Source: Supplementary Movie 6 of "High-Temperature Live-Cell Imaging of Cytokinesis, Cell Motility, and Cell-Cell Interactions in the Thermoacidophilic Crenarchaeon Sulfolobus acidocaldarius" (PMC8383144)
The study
The authors set up a heated microscope chamber with a heated oil-immersion objective and use it to film live cells of the heat- and acid-loving archaeon S. acidocaldarius, looking at division, movement, shape and contacts between cells.

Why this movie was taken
It compares cells on the glass with cells in the liquid above. Unsynchronised wild-type cells (strain DSM 639) are in conditioned Brock's medium at 75°C, on uncoated glass streaked with patches of gelled medium to help attachment; the medium is not perfused. Single panel, transmitted-light DIC with green LED light, 100X lens, no fluorescent marker. According to the caption, surface-adhered cells are in focus and cells far from the surface appear as out-of-focus objects. The printed clock runs from 00:00:00 to 00:04:59 over 300 frames, about 1 s per frame (the methods give 10 s as the general interval). Scale bar 5 µm. The granular material at the lower left is not labelled.

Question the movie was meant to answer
How do cells at the surface and cells in suspension behave over time, and is there any relation between the two?

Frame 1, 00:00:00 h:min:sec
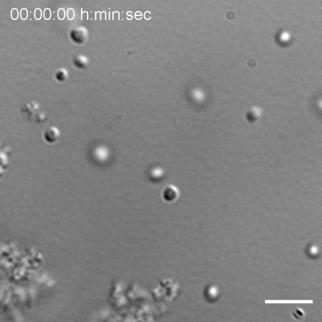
Sulfolobus acidocaldarius is a roughly spherical archaeon one to two micrometres across, bounded by a single tetraether-lipid membrane under a protein S-layer. From other work, it swims with archaella, rotary filaments powered by ATP, and holds surfaces with Aap pili, helped by thinner threads; its Aap pili also retract, so attached cells can twitch in small jerky steps (PMC11178785). A cell can therefore be free, fixed, tethered or crawling. No filament can be resolved here. At 75°C, with no perfusion, free cells should move by swimming, Brownian motion and convection, while attachment should hold others back. The movie tests whether these groups stay separate over five minutes or exchange cells.

Both groups seem to be present already. The round cell near the centre and several at the upper left have crisp edges, placing them at or near the glass. Other cells are soft, bright blurs lying out of the focal plane, probably suspended above it; one sits beside the sharp central cell, but their different focus argues against contact. The sharper cells span about 1.2–1.8 µm, as expected for an unsynchronised population, and none shows a clear division furrow. The granular clumps may be gelled medium or precipitate. Focus alone cannot prove attachment; only staying put in later frames can.

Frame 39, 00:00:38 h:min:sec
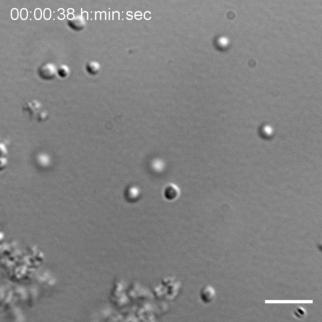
The two groups exchange members: one cell loses its firm hold while others stay put. The round cell beside the small granular clump sits still and sharp until about 19 s, then steps off, swings back against the clump more than once up to 28 s, and loses focus. It is now a soft blur about 3 µm from where it sat, so it is loosened rather than clearly gone. Active release, passive bond breakage and a weak initial hold all remain possible. The central cell moves no more than the stationary granules, so it is firmly anchored, even when a mobile cell comes up against it near 32 s and separates. The small upper-left cell only wobbles by about 0.1 µm, and a larger cell has come into focus against it; whether they adhere is unclear.

The liquid higher up is flowing: the most blurred cells all drift the same way at roughly 1–3 µm/s, probably with convection. Cells near the glass instead wander in differing directions, and Brownian motion alone could carry them several micrometres in a few seconds, so swimming is not demonstrated. Two other sharp upper-left cells shifted too, confirming that focus overstates attachment.

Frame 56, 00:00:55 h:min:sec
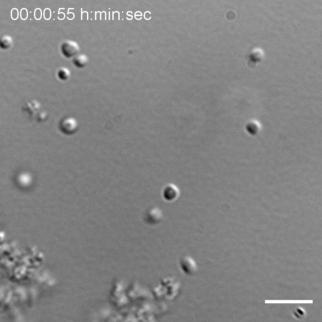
Surface cells are holding on while free cells touch them and leave, so contact alone is not producing lasting adhesion. The larger cell beside the small, wobbling one stayed against it until about 44 s, then broke away without dragging it along, so any bond was brief. It paused beside the small granular clump from about 46 to 52 s and slipped free there too. Another mobile cell hovered within a few micrometres of the anchored central cell and touched it, and the central cell never shifted.

The neighbour of the small wobbling cell moved only about 1.5 µm net in 17 s, far less than free diffusion should allow, so a loose tether or drag near the glass probably restrains it. A second large, slightly oval cell has just moved against it. This cell did not come down from the liquid: it stays in focus throughout and shifts about 3 µm along the glass, which a slack hold or pilus-driven twitching could both produce. The free cells' steps, roughly 1–3 µm over two to three seconds, still fit Brownian motion, and no newcomer has clearly become fixed.

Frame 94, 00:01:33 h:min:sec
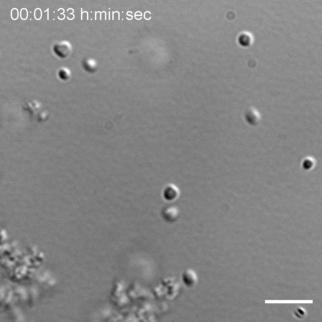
Several cells now look tethered or crawling rather than simply fixed or free: they move but never get far. A mobile cell has stayed within about 3 µm of the anchored central cell, seen touching it, below it, to one side, then below again, and it lies sharp and almost still for several seconds near 1:10. If this is one cell throughout, something probably holds it, perhaps a filament too thin for DIC, fixed to the glass or to the central cell. Free diffusion of a cell this size in 75°C water should carry it roughly 10 µm in 38 s, somewhat less near glass.

The large upper-left cell soon parted from its neighbour, so that contact was brief too. It stays in focus and alternates rest with movement: still for about 11 s from 0:56, then wandering about 1.5 µm, then still again from 1:26. Such stop-and-go motion is what twitching looks like in other work, where retracting Aap pili drive a saltatory random walk (PMC11178785), although slipping of a slack tether would also fit. The cell beside the lower clump also stays local, as does a right-hand cell that moves in and out of focus. Meanwhile, cells visiting the small granular clump came and went, and none stayed.

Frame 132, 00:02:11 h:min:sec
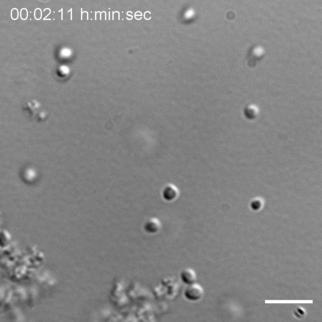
Loose confinement now looks like a lasting state between fixed and free. The lone right-hand cell leaves focus and returns at least twice, yet mostly stays within about 2 µm of one point over 38 s, and the cell beside the lower clump is equally restrained. A flexible tether would allow this motion without letting the cell diffuse away. Which filament is unclear: Aap pili reach several micrometres, but in other work cells lacking archaella lost their tethered population (PMC11178785). The companion of the anchored central cell touches or passes over its edge at 1:34, then stays local but ends about 3.5 µm away, so a long thread or a hold on the glass fits better than direct cell–cell adhesion.

At the upper left, the large cell takes a step of about 1 µm and then locks in place from about 1:39 to 2:02, moving less than a tenth of a micrometre or so, before it comes loose and lifts out of focus. Firm holding can therefore begin and end within half a minute. Its neighbour swings round and apparently overlaps the small wobbling cell. The small sharp cell near the right edge wandered about 7 µm, so it had not been captured. A large suspended cell came into focus and met the lower-clump cell only seconds ago, too recently to call adhesion.

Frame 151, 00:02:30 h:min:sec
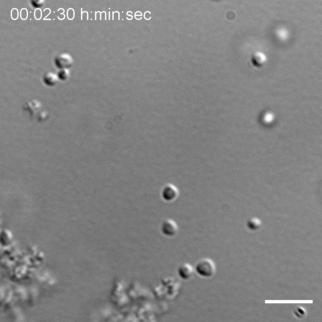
One cell contact is now outlasting a chance collision. The large newcomer stays against the smaller cell by the lower clump and swings about 80° around it, from below it to its side, over 19 s. Unbound cells this size should drift several micrometres apart in that time, so a flexible link is likely, perhaps pili or surface glycans. Separate loose holds on the glass or clump could also keep them together. A narrow gap opens by the end, so the link is slack or already failing.

At the upper left, the large cell returns to focus and the other neighbour passes over the small wobbling cell to its far side, leaving all three touching. The large cell is a long-standing resident of this spot, so its return points to a persistent slack hold rather than a fresh capture from the liquid. The anchored central cell stays fixed, while its companion leaves focus and comes back without reaching it. The right-hand cells also stay local, though one may roam about 4 µm before returning, suggesting a longer tether or simply weaker confinement.

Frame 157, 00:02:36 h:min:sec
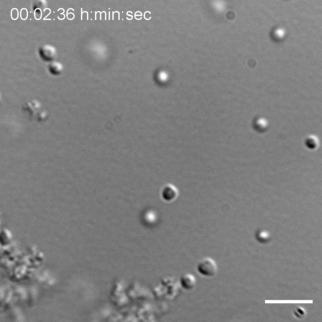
The trio at the upper left breaks up: three cells line up, two overlap at about 2:32, and a second later one has pulled away as an out-of-focus blur while a large–small pair shifts together by 1–2 µm. The overlap hides which smaller cell left, so the small tethered cell may itself have been released. The remaining bonds are evidently weak or slack.

The large newcomer by the lower clump now looks surface-held. It stays sharp and moves only about 0.2 µm in 6 s, while its smaller partner swings toward the clump and the gap widens. Attachment to glass, probably by pili, explains this better than the cell–cell link I favoured.

The anchored central cell's companion meets or passes over its edge near 2:33, then leaves within a second. A sharp upper-right cell lingers, then lifts off, moving nearly 4 µm in 2 s, a large but still possible Brownian displacement. Proximity still does not ensure attachment.

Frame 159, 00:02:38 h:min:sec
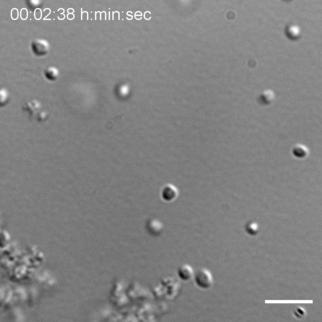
The large and small cells beside the lower clump turn around one another as a pair. The small one goes from below its partner's flank to above it, roughly 50° in 2 s, while the gap between them closes to near contact. Both cells move about 1 µm, so I was wrong that the large newcomer is held firmly by the glass. A flexible cell–cell link, perhaps pili or surface glycans, regains support, although two separate slack tethers would also fit.

The upper-left large–small pair comes apart within a second and drifts to about 3 µm between centres, so that contact was brief. Each has moved only about 1 µm, too little to show full release.

The right-edge cell changes from a round to an oval outline as it moves about 1.6 µm, most likely an oval cell tumbling rather than changing shape, which suggests free rotation. An upper-centre cell covers over 4 µm in 2 s while a much more blurred cell nearby drifts the same way, so the convective flow above the glass probably adds to its Brownian motion. The anchored central cell remains fixed.

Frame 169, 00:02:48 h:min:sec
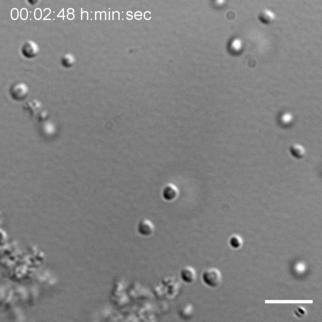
The large upper-left cell locks in place again. It shifts about 1 µm by 2:40, then stays sharp and moves only about 0.1 µm through 2:48, far less than diffusion allows. It has already sat this still at least three times, for as long as 23 s between 1:39 and 2:02, at spots a micrometre or so apart. The cell thus seems to stop, step and stop again, rather than progress from roaming to fixed. Pili that attach, retract and let go, the twitching known from other work (PMC11178785), would explain this; repeated snagging of a slack tether could too. The smaller cell beside it jumps over 3 µm away, then lingers in focus without being pulled back, so a link between those two looks unlikely.

The central cell's companion also settles, sharp and within about 1 µm from 2:43, but that is too brief to call attachment. Below, the large and small cells stay in near contact for about 7 s, then a gap of roughly half a micrometre opens as the large one moves off. The small one barely shifts, so separate tethers now look at least as likely as a cell–cell link.

A mobile cell reaches the small granular clump near 2:45 but is past it and out of focus by 2:48, while a second, larger cell settles against the clump's other side.

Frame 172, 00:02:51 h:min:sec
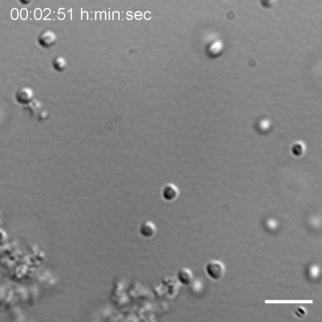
The large upper-left cell ends its pause with a jump. It stays put until 2:49, then moves about 1.6 µm within a second and a little further by 2:51, while remaining in focus. Rest followed by a sudden step, without loss of the surface, fits a cell whose pili let go or retract while another hold remains; from other work, twitching cells also move backward when a pilus detaches (PMC11178785). One step this size also fits Brownian motion on a slack tether and does not prove release.

The central cell's companion stays within about half a micrometre for some eight seconds since it settled, but the upper-left cell shows why that is not yet proof of a lasting hold. The lower large cell moves another 0.9 µm from its small partner, which shifts only about 0.3 µm; this further weakens a short cell–cell link. A blurred cell nears that partner at a different depth, so contact is unproven.

Below the right-hand group, the small sharp cell leaves focus and travels about 4 µm in 3 s. A larger cell remains pressed against the small granular clump, and another out-of-focus cell crosses that clump without stopping.

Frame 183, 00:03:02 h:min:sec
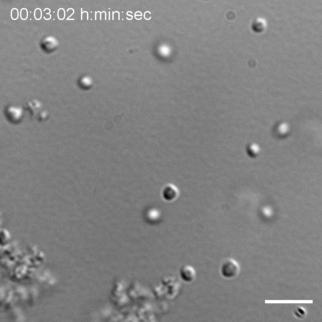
The central cell's companion goes back to loose confinement, so its roughly eight settled seconds were another pause. It loses focus by 2:53, returns at 2:55, then leaves the focal plane again, yet ends only about 1.6 µm from where it began. A slack tether still explains this best.

The large upper-left cell stays in focus within about 0.7 µm, so its earlier jump was not release. Its smaller neighbour moves off by over 3 µm. A cell pressed against the small granular clump holds until 2:59, then drops out of focus and shifts about 1 µm away: that clump's grip is also temporary.

Contacts between mobile cells still fail to stick. Two right-hand cells nearly touch at 3:00 but are almost 4 µm apart two seconds later. Below, the large cell drifts to about 4.4 µm from its small partner between centres, making a short cell–cell link unlikely. Far above the glass, blurred cells keep crossing in one direction at nearly 3 µm/s, while these near-surface cells do not follow.

At the upper right, a newcomer stays in focus from 2:55 within about 0.7 µm, another possible capture. The central cell remains anchored.

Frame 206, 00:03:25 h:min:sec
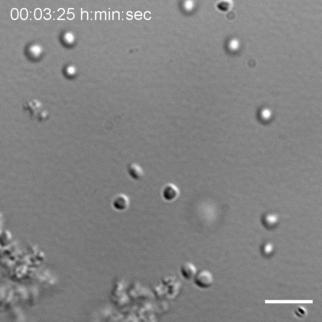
The lower large and small cells meet again after a wide separation, showing that contact is repeatable without a short, permanent bond. The large cell drifts to nearly 6 µm between centres by 3:10, then returns and rests against its partner from 3:20. The small cell itself creeps onto the clump's edge, sits there sharp at 3:15–3:18, and comes back. Long glass tethers, slowed diffusion near the surface and chance re-encounter all remain possible. The large cell's outline looks pointed at 3:10 and round again by 3:14; an irregular cell turning over, or a brief change of shape, would look the same in this view.

The central cell stays anchored, but its companion approaches without clearly touching it and then works about 5 µm away in short steps, mostly in focus, before locking still from 3:21. If this is the same cell, its earlier 4 µm range was no limit. A stepwise walk ending in a hold fits surface crawling by pilus retraction better than a fixed short tether, though Brownian steps near the glass are not excluded.

The upper-right newcomer left its spot by 3:10, so that was another pause. At the upper left, the large cell travels about 1.5–2 µm out and back and ends out of focus with its small neighbour, consistent with loose confinement.

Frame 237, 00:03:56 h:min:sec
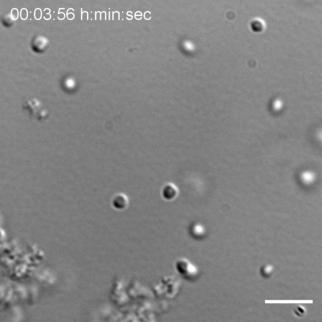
The surface now appears to have gained another firmly held cell, the best case so far for recruitment from the loosely confined group. The central cell's presumed companion, about 5 µm away, stays sharp and shifts less than about 0.1 µm over 31 s, as steadily as the anchored cell itself. That outlasts every pause of the large upper-left cell, so attachment, probably by several pili, is likely. A mobile oval cell nearby drifts out of focus, so being close was not enough to be held.

The lower pair remains in near contact until about 3:49, almost half a minute and the longest contact yet, then is about 3 µm apart by 3:51. A weak cell–cell link regains plausibility; by 3:54–3:56 a cell again lies against or over the small one, probably the same partner returning.

The large upper-left cell returns to focus and stays within about 0.6 µm, even when touched by a neighbour. Below the right-hand group, one cell travels nearly 5 µm between 3:30 and 3:35, over 3 µm of it in one second, and then lingers at its new place. The confined right-hand cell is a different one: it still roams within about 3 µm of the point it has occupied for minutes.

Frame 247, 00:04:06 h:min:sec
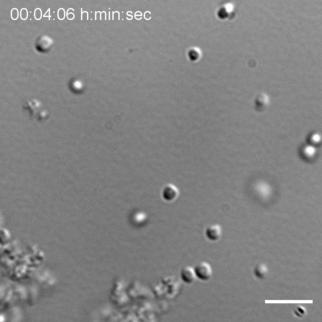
The recently held cell comes loose, so my case for its stable recruitment was premature. After more than half a minute almost motionless, it remains in place at 3:58, but its spot is empty at 3:59, just as a suspended cell drifts across it. Their images overlap during the departure. The blur keeps to its course beyond the spot, so the sharp cell now about 1.8 µm away is more likely the released one, and it then stays local, as if still on a slack hold. A collision or the liquid dragged along by the passing cell could have helped break weakening pili bonds, but spontaneous or active release is equally possible; one coincidence cannot decide. The central cell and the clumps stay fixed, so the stage did not move.

The lower small cell keeps a larger partner, probably its earlier companion back in focus, within about 2 µm for several seconds while that partner swings around its side. This again fits a slack cell–cell link or overlapping separate tethers. The large upper-left cell remains local. Pairs touching or overlapping at the upper right and right edge are too new to call adhesive.

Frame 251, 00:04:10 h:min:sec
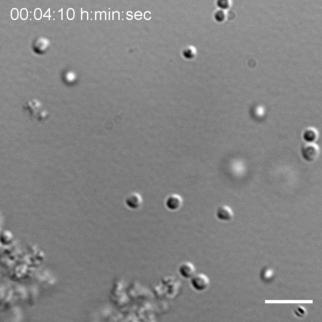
The anchored cell near the centre starts to move along the glass. After some four minutes with no shift beyond about 0.2 µm, it creeps roughly 1 µm over 4 s in several steps of 0.1–0.45 µm, still in sharp focus, while the granular clumps stay put and nearby cells move in other directions, so this is neither stage drift nor bulk flow. The pace, near 0.3 µm/s, matches the Aap pilus retraction speed measured in other work, where retraction makes attached cells twitch (PMC11178785). One pilus reeling the cell in as other bonds let go would explain this well; a hold going slack remains possible, since no pilus is visible. Full release would likely have carried it further and out of focus. Even the firmest attachment here is therefore not permanent.

Contacts last better in this interval. The right-edge pair stays together as both cells come into focus, and the upper-right pair also remains touching, so weak adhesion is more plausible, though 4 s is short. The lower large cell swings about 55° around its small partner with only a slight gap opening, again fitting a slack link or overlapping tethers. Another suspended cell passes the right-hand group far out of focus.

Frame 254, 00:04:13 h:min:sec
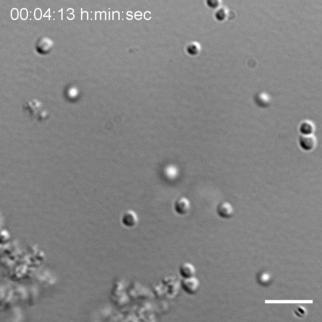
Contacts between cells are outlasting holds on the glass. The right-edge pair shifts together by about 1 µm without separating, better evidence for a weak cell–cell link than touching alone. The upper-right pair also stays in contact while one partner swings round the other. By the lower clump the small cell barely moves, as its large partner swings back and forth around it and closes the gap, fitting a slack link pivoting on a surface-held cell.

None of the three cells in the row below centre holds still. They move and some briefly change focus, but net shifts stay within about 2 µm, so the formerly anchored cell remains loosened, not clearly released.

One suspended cell travels about 7 µm in 3 s, roughly twice the expected Brownian distance, and a fainter, more out-of-focus object moves alongside. Local flow higher in the liquid probably carries both; coordinated swimming is less likely. Cells near the glass do not share this motion.

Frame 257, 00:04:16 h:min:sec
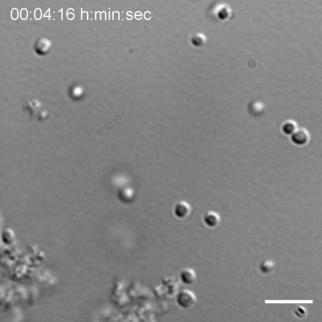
A right-edge pair now behaves like a linked unit: its two unequal cells shift together by roughly 1–2 µm and turn about 45° while keeping the same spacing. Two cells diffusing independently would be unlikely to do this, so they are probably joined by a short link, perhaps pili or surface glycans, while not firmly held by the glass.

Other contacts are weaker. The lower large cell moves away from its small partner, opening a gap of about 0.7 µm. At the upper right, one partner lifts out of focus over the other, so continued contact is unproven.

In the row below centre, the left cell swings out and blurs at 4:15, then is partly back in focus about 2.6 µm from where it began, so it remains loosely held near the glass. The blur now beside it is the bright suspended cell passing overhead, at a different depth. The middle cell creeps only 0.4 µm, the most restrained of the three. The bright suspended cell and the fainter object again travel in broadly the same direction, about 5 and 10 µm, which supports local flow above the glass.

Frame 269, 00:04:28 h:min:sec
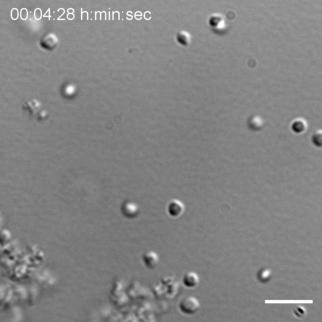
The liquid above the glass keeps flowing while cells close to the surface stay put. At least two far-out-of-focus cells cross the field one after the other in the same direction, at a fairly steady 3 µm/s or so. Brownian motion would not hold a course like that, and coordinated swimming is less likely than convection. The surface layer is a sheltered zone, in which the large upper-left cell and its small neighbour each shift less than 1 µm.

Cell–cell links fail too. The right-edge pair stays in contact until about 4:24, then a gap opens and reaches about 1 µm by 4:28, so the short link I inferred was temporary. The large partner leaves against the overhead drift, so that flow probably did not pull it away. The upper-right pair parts to about 3 µm, then touches again two seconds later; a slack tether or a chance re-encounter would fit.

In the row below centre, the middle cell moves only 0.7 µm net. Its right-hand neighbour loses focus and leaves after 4:22, and apparently travels about 6 µm in 2 s before lingering, back in focus, just above the lower clump: an exchange from one surface site to another, if the two are the same cell.

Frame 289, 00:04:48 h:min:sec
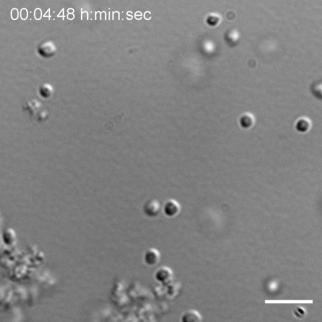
Three cells have a firm hold on the glass, while their neighbours roam around them and leave focus. The middle cell below centre, the right-edge cell and one upper-right cell each shift about 0.4–0.5 µm early on, then stay sharp and nearly still for at least 13 s, so the middle cell's creep has stopped. More pili may have engaged, though earlier pauses like this ended in release.

The upper-right partner moves around its held neighbour, overlapping it and then about 1.6 µm below at 4:38, beside it at 4:41 and below again at 4:45, before parting to about 2.7 µm. A slack tether pivoting on a surface-held cell fits best. The lower pair widens to about 5.3 µm as the small cell moves onto the clump and stays there from 4:41. That favours separate holds over a short cell–cell link.

Several very blurred cells appear above the glass, consistent with continuing flow, without displacing the held cells.

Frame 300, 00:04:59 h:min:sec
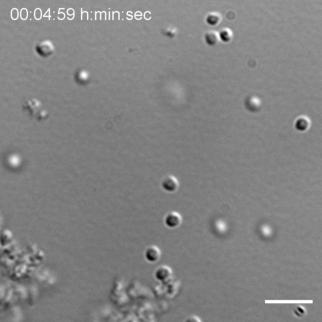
The two groups are still exchanging cells as the movie ends: firm holds slip, while suspended cells come down toward the glass. A very blurred cell below centre, which the overhead flow had been carrying along, stops drifting after 4:49 and sharpens while staying within about 2 µm for ten seconds. Descent into the slow layer at the glass probably brings it within reach of pili, making this the clearest arrival from the flow, though it is not yet still or fully in focus.

The middle cell below centre stays still until 4:55, then moves about 1.2 µm by 4:59, in focus throughout, so its attachment has loosened again or it is twitching. Its neighbour overlapped it just before, but that coincidence does not prove a dislodging collision; the neighbour ends sharp, about 4 µm away.

The large upper-left cell wanders about 2 µm and returns almost to its starting point, as a slack tether would allow. The small cell near the upper-left clump also swings back some 4 µm to the neighbourhood it occupied for the past minute or more, so it is still confined rather than released.

The right-edge and upper-right held cells and the two above the lower clump stay within about 0.3 µm. Over five minutes, attachment here therefore looks like a reversible range from firm to loose holding, with no detectable division; swimming remains unproven.

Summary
*S. acidocaldarius* cells here range from firmly held on the glass, through loosely confined near it, to suspended. From other work, Aap pili hold cells to glass and retract, so attached cells twitch in small steps (PMC11178785); no filament is resolved here. One central cell stayed within about 0.2 µm for four minutes, then moved about 1 µm in 4 s from 4:06 and 2.2 µm by 4:14, in focus throughout. The large upper-left cell alternated rest and movement: it sat still at 0:56–1:07, 1:26–1:34, 1:39–2:02 and 2:40–2:49, with moves of about 1–2 µm between. Another cell held for over 30 s before leaving its spot at 3:59. A right-hand cell roamed within about 3 µm of one point for all five minutes, as a slack tether would allow.

Most contacts between cells were brief, but the lower pair touched for nearly half a minute (3:20–3:49), and a right-edge pair moved and turned together until about 4:24. Throughout the movie, strongly blurred cells drifted in one direction, mostly at 2–3 µm/s, probably with convection, while cells near the glass did not follow. No cell visibly divided, and swimming was not demonstrated.

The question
Partly answered. Surface cells stay sharp and either shift only tenths of a micrometre, step and pause, or wander within a few micrometres. Suspended cells blur and cross the field, carried by a flow that fades toward the glass; their remaining motion fits Brownian diffusion. The groups are related by exchange: cells lose their hold (19 s, 3:59), loosely confined cells become firmly held (3:21–3:58, 4:35–4:48), and one suspended cell slowed and sharpened near the glass at the end (4:49–4:59). Touching a held cell did not reliably recruit a newcomer, and no collision was shown to dislodge one. Five minutes, one focal plane, few cells and uncertain identities after blurring prevent measurement of exchange rates. Focus alone does not prove attachment, nor does the movie show whether release is active.

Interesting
First, attached cells stop, step and stop again. The central cell's late creep, about 0.3 µm/s, matches the published speed of Aap pilus retraction (PMC11178785), so twitching is a good candidate, against passive slipping of a slack hold. I am confident of the pauses and steps, but only moderately of the mechanism. Filming *aap* mutants here, or labelled pili, would test it.

Second, one right-hand cell moved and changed focus constantly yet never left a patch about 6 µm wide; its displacement stopped growing after about 10 s, whereas a free cell's would keep rising. Confinement is clear, but the tether is not identified: in other work, cells lacking archaella lost the tethered class (PMC11178785), so archaella, pili and threads all deserve testing in mutants.

Third, the right-edge pair shifted and turned about 45° together before parting, suggesting a short, breakable cell–cell link. Confidence is moderate for the link and low for its nature. Faster 3D tracking, *ups* or S-layer glycosylation mutants and electron microscopy of pairs could identify it. More cells also lie in focus late on, roughly nine in the last minute against six in the first, but counts fluctuate and focus may shift, so growing attachment is uncertain.

